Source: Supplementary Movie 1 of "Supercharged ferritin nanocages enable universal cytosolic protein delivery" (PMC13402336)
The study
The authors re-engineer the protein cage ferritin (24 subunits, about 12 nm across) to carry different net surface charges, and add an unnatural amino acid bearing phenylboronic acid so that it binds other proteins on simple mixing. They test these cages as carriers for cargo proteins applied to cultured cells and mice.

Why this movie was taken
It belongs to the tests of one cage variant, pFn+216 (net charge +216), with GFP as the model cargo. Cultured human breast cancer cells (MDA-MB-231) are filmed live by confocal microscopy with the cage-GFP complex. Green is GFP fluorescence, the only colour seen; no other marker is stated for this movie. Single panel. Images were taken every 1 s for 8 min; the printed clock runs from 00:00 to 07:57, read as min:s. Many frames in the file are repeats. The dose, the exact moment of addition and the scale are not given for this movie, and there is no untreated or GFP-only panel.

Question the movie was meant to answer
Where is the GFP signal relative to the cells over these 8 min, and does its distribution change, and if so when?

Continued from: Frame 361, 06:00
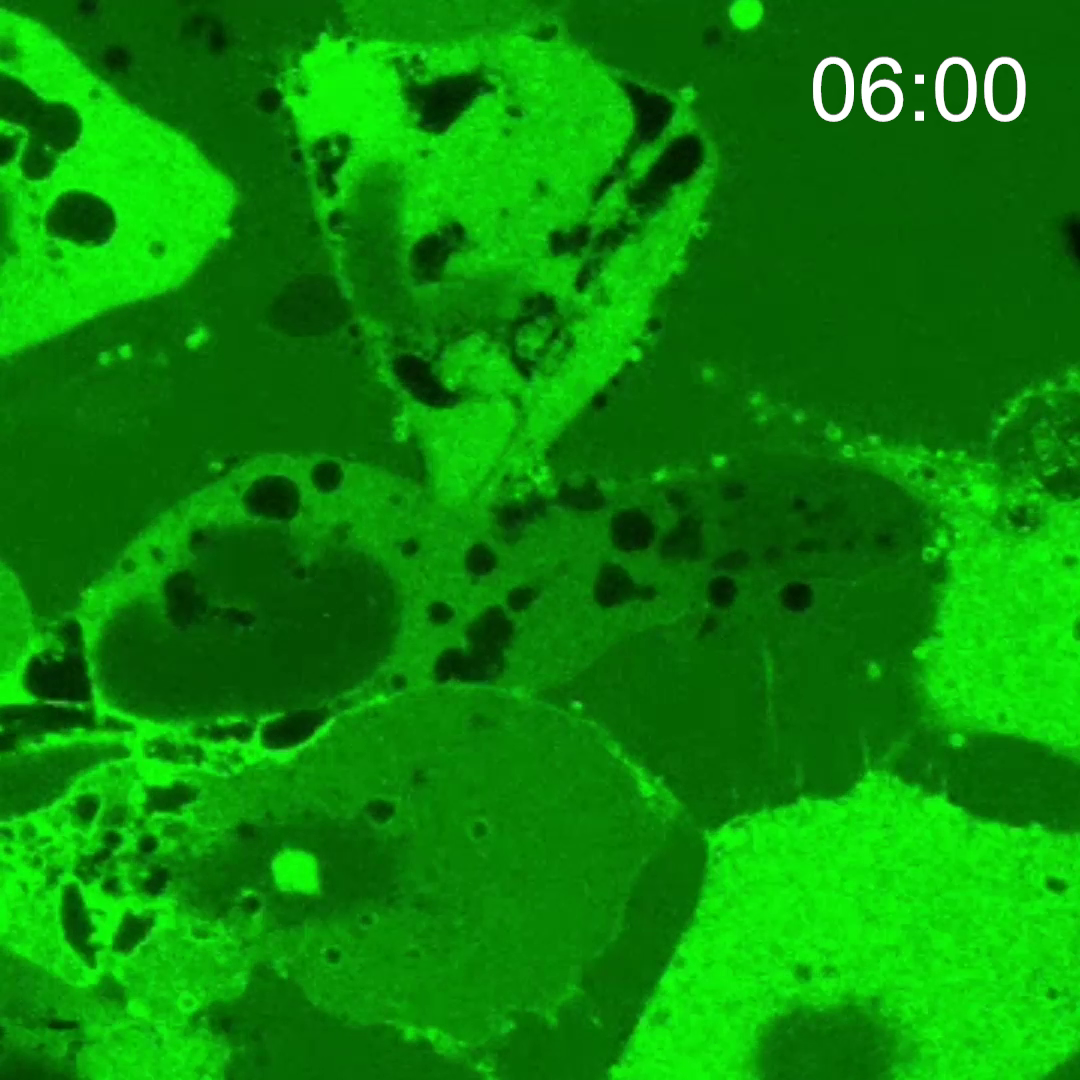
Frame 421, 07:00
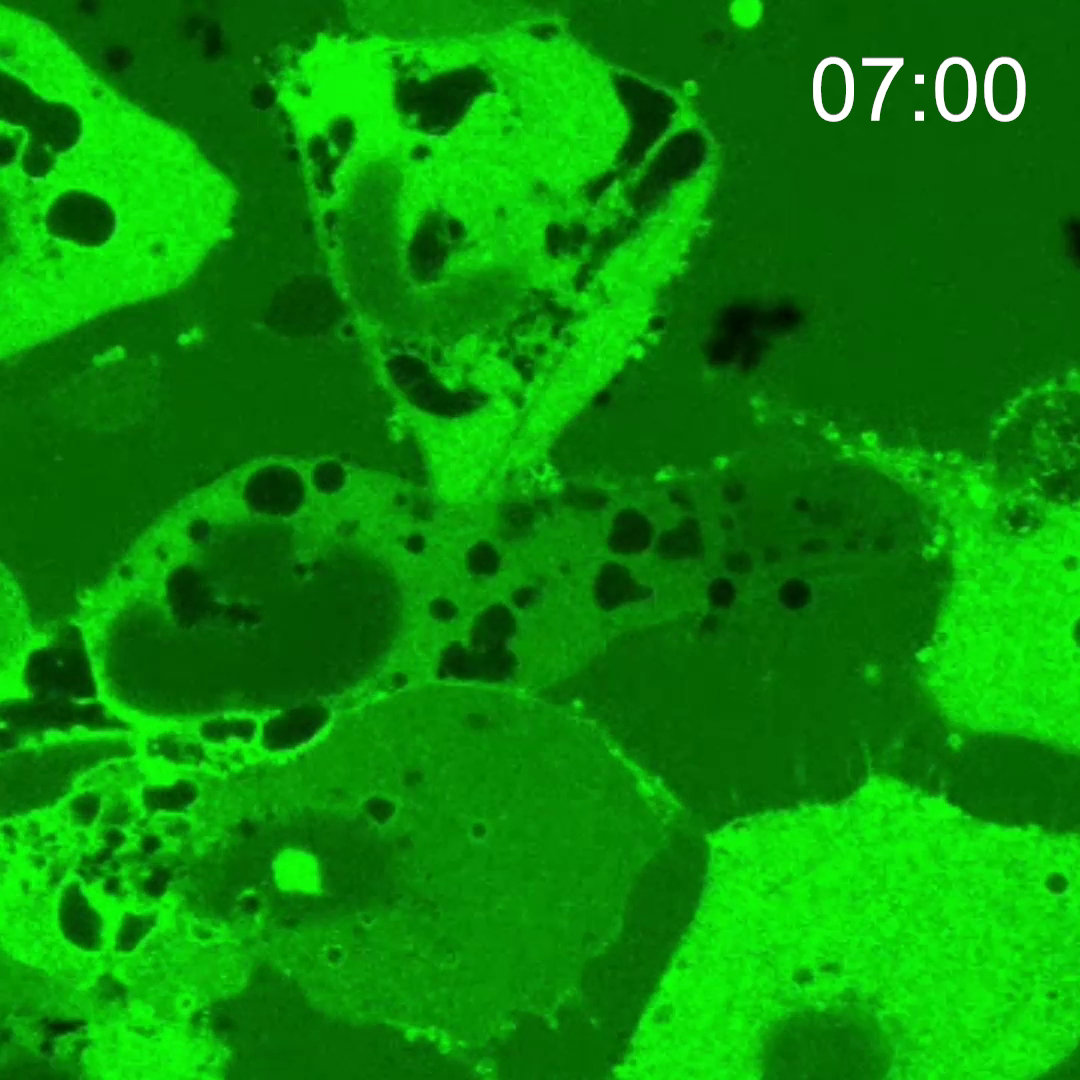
The loaded cells are now changing mainly in their internal membranes, while cargo entry continues more gently. Swelling is strongest in the upper cell, where total void area still rises by about a fifth: the compartment near the lower left margin lengthens into a crescent, the upper voids widen and small vacuoles round up, while the membrane tangle beyond the nucleus breaks into finer pieces. In the middle cell and the vesicle-rich left end of the lower cell, individual voids round and reshape but their total area to the right of the middle nucleus and at lower left hardly changes, so net swelling there has nearly stopped. Osmotic or ionic imbalance remains the likely driver, and the dark lumens show that these membranes still exclude most of the complex.

The middle cell's arm tip has nearly reached the medium's level and its border has softened, which favours slow, hindered filling. Its neighbour's facing edge retracts very slightly, probably as adhesion or cortical tension changes.

The upper cell brightens modestly; the brightest cells are steady, so uptake there may balance loss or have filled the available binding sites. Nuclei now span about nine-tenths of the medium to slightly above it, at roughly half of cytoplasm. They are no longer darker than the medium as a group, so persistent exclusion is a weaker argument for cargo being caged.

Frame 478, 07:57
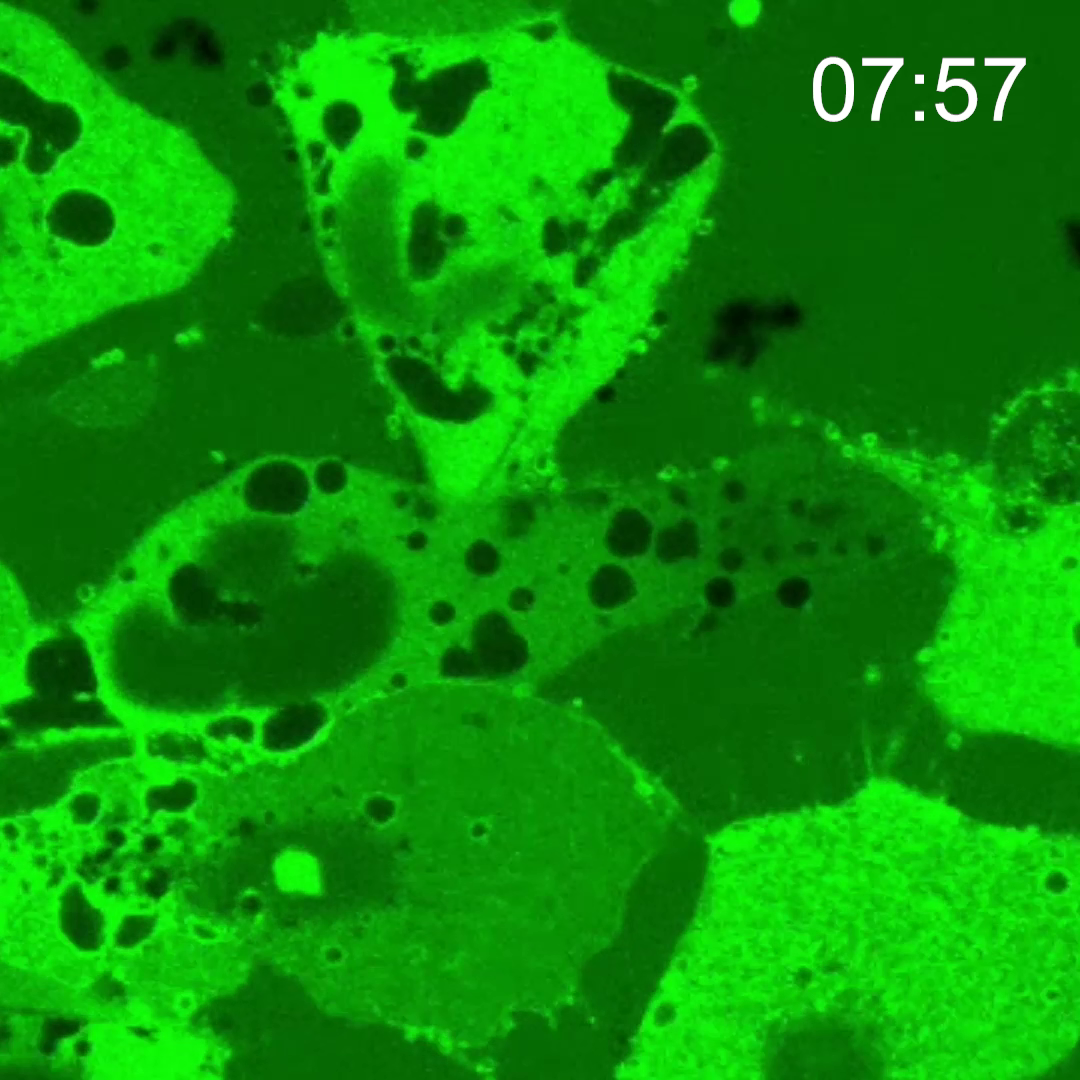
The cells end the movie with cargo widely spread through their cytoplasm while vacuoles keep rounding and joining. In the upper cell, the thin partition across the crescent-shaped void disappears, and narrow voids near the upper-left margin give way to a rounder one. In the middle cell, the lower cluster becomes smoother and lobed and an irregular neighbour turns round with little gain in total area, so reshaping now outweighs swelling there. Lost partitions favour fusion, though a single focal plane cannot prove it. The middle nucleus shows its lower notch and clefts deepening again, so its earlier smooth outline was reversible, through shape change or movement in depth.

The middle cell's arm tip now slightly exceeds the medium, making its lower border visible again. It remains below the rest of the arm, which fits slow, hindered filling without ruling out a separate leaky compartment. The upper cell still gains slightly. The lower-right and upper-left cells, among the first loaded, instead dim by about 5% while the medium stays constant; cargo loss, thinning, a small depth shift or bleaching of bound GFP could explain this.

Nuclei remain at roughly half of cytoplasm, but three of the four measurable ones now exceed the medium and the middle one nearly matches it. The lower cell's nucleolus-like spot stays at the display ceiling. The overall pattern supports direct cytosolic entry, but without controls, release from the cage and harmless delivery remain unproven.

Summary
The strongly positive cage probably sticks to anionic glycans on the cancer cell surface, and its GFP cargo then crosses into the cytosol. At 00:00 most cells exclude GFP from their interiors, although bright rims, puncta and patches mark their edges. By 00:59, diffuse signal spreads inward from local edge sites in several cells, as expected for membrane permeation followed by hindered diffusion. Cells and regions within them differ widely: the upper-left cell clearly exceeds the medium within the first minute; the large lower cell's left end does so by 00:59, but its rounded part only near 04:00; and the bottom-left cell begins to fill between 02:00 and 03:00 and passes the medium mainly between 04:00 and 05:00. Cytoplasm exceeds a medium level that stays constant, so anionic components such as RNA probably retain the cargo. Nuclei stay at roughly half of cytoplasm but approach or pass the medium by 06:00 to 07:57. GFP-free compartments swell in the upper-left cell from about 00:40 and in the upper and middle cells mainly from 03:00 or 04:00, suggesting osmotic or ionic stress. The lower-right cell retracts from its neighbours, clearly between 03:00 and 04:00. By 07:57 the cytoplasm is widely loaded, and the first-loaded cells have stopped gaining.

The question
GFP begins mostly outside the cells and at their margins (00:00), then becomes diffuse in the cytoplasm. The change is visible within the first minute, advances as gradients through 02:00, exceeds the medium in several cells by 04:00, and reaches nearly all visible cells by 06:00 to 07:57. Nuclei stay darker than cytoplasm, but not darker than the medium for long. The movie answers where and when clearly for this field, but the mechanism only partly. Diffuse filling around dark organelles favours direct cytosolic entry over vesicle trapping, yet GFP in acidic vesicles could be dim and missed. Without controls or a viability marker, membrane damage and cage dependence remain unresolved, as does cage release; early vacuolation, blebs and retraction make damage a serious possibility.

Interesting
First, GFP-free vacuoles follow loading. They swell in the upper-left cell within about 20 s from 00:40, while total void area in the upper cell grows about sevenfold from 03:00 to 07:57, and the middle cell's voids to the right of its nucleus enlarge mainly from 04:00 to 06:00. They could be swollen ER, endosomes or mitochondria responding to a leaky plasma membrane; in other epithelial cells, plasma membrane pores make the ER vacuolate (PMC6669444). I am confident of the enlargement, less so of fusion. Organelle markers, z-stacks, propidium iodide, calcium imaging and osmotic protection would test this.

Second, nuclei lag while a compact spot within the lower cell's nucleus appears by about 00:40, exceeds the medium soon after 02:00 and reaches the display ceiling near 06:00. Nuclear pores have no sharp size limit, though 5 nm or 40 to 60 kDa is often cited (PMC9437005), so whole cages should enter poorly. Yet the nuclear rise may mean some GFP is free, unless it is mostly out-of-focus cytoplasm, which also lightens the vacuoles. The spot outshines the cytoplasm around it, which favours a binding-rich nucleolus over a cytoplasmic fold, but other nuclei show no equally clear spot. A separately labelled cage, a nucleolar marker, z-stacks and cage-GFP FRET would help.

Third, neighbouring cells in the same medium load minutes apart, and entry is local enough for one end of a cell to exceed the medium while the other is nearly empty. Differences in surface glycans, membrane tension or repair could set where and when the membrane yields. The variation is clear, its cause speculative. Heparinase treatment, glycan staining and repair reporters, scored at each entry site, could separate these.

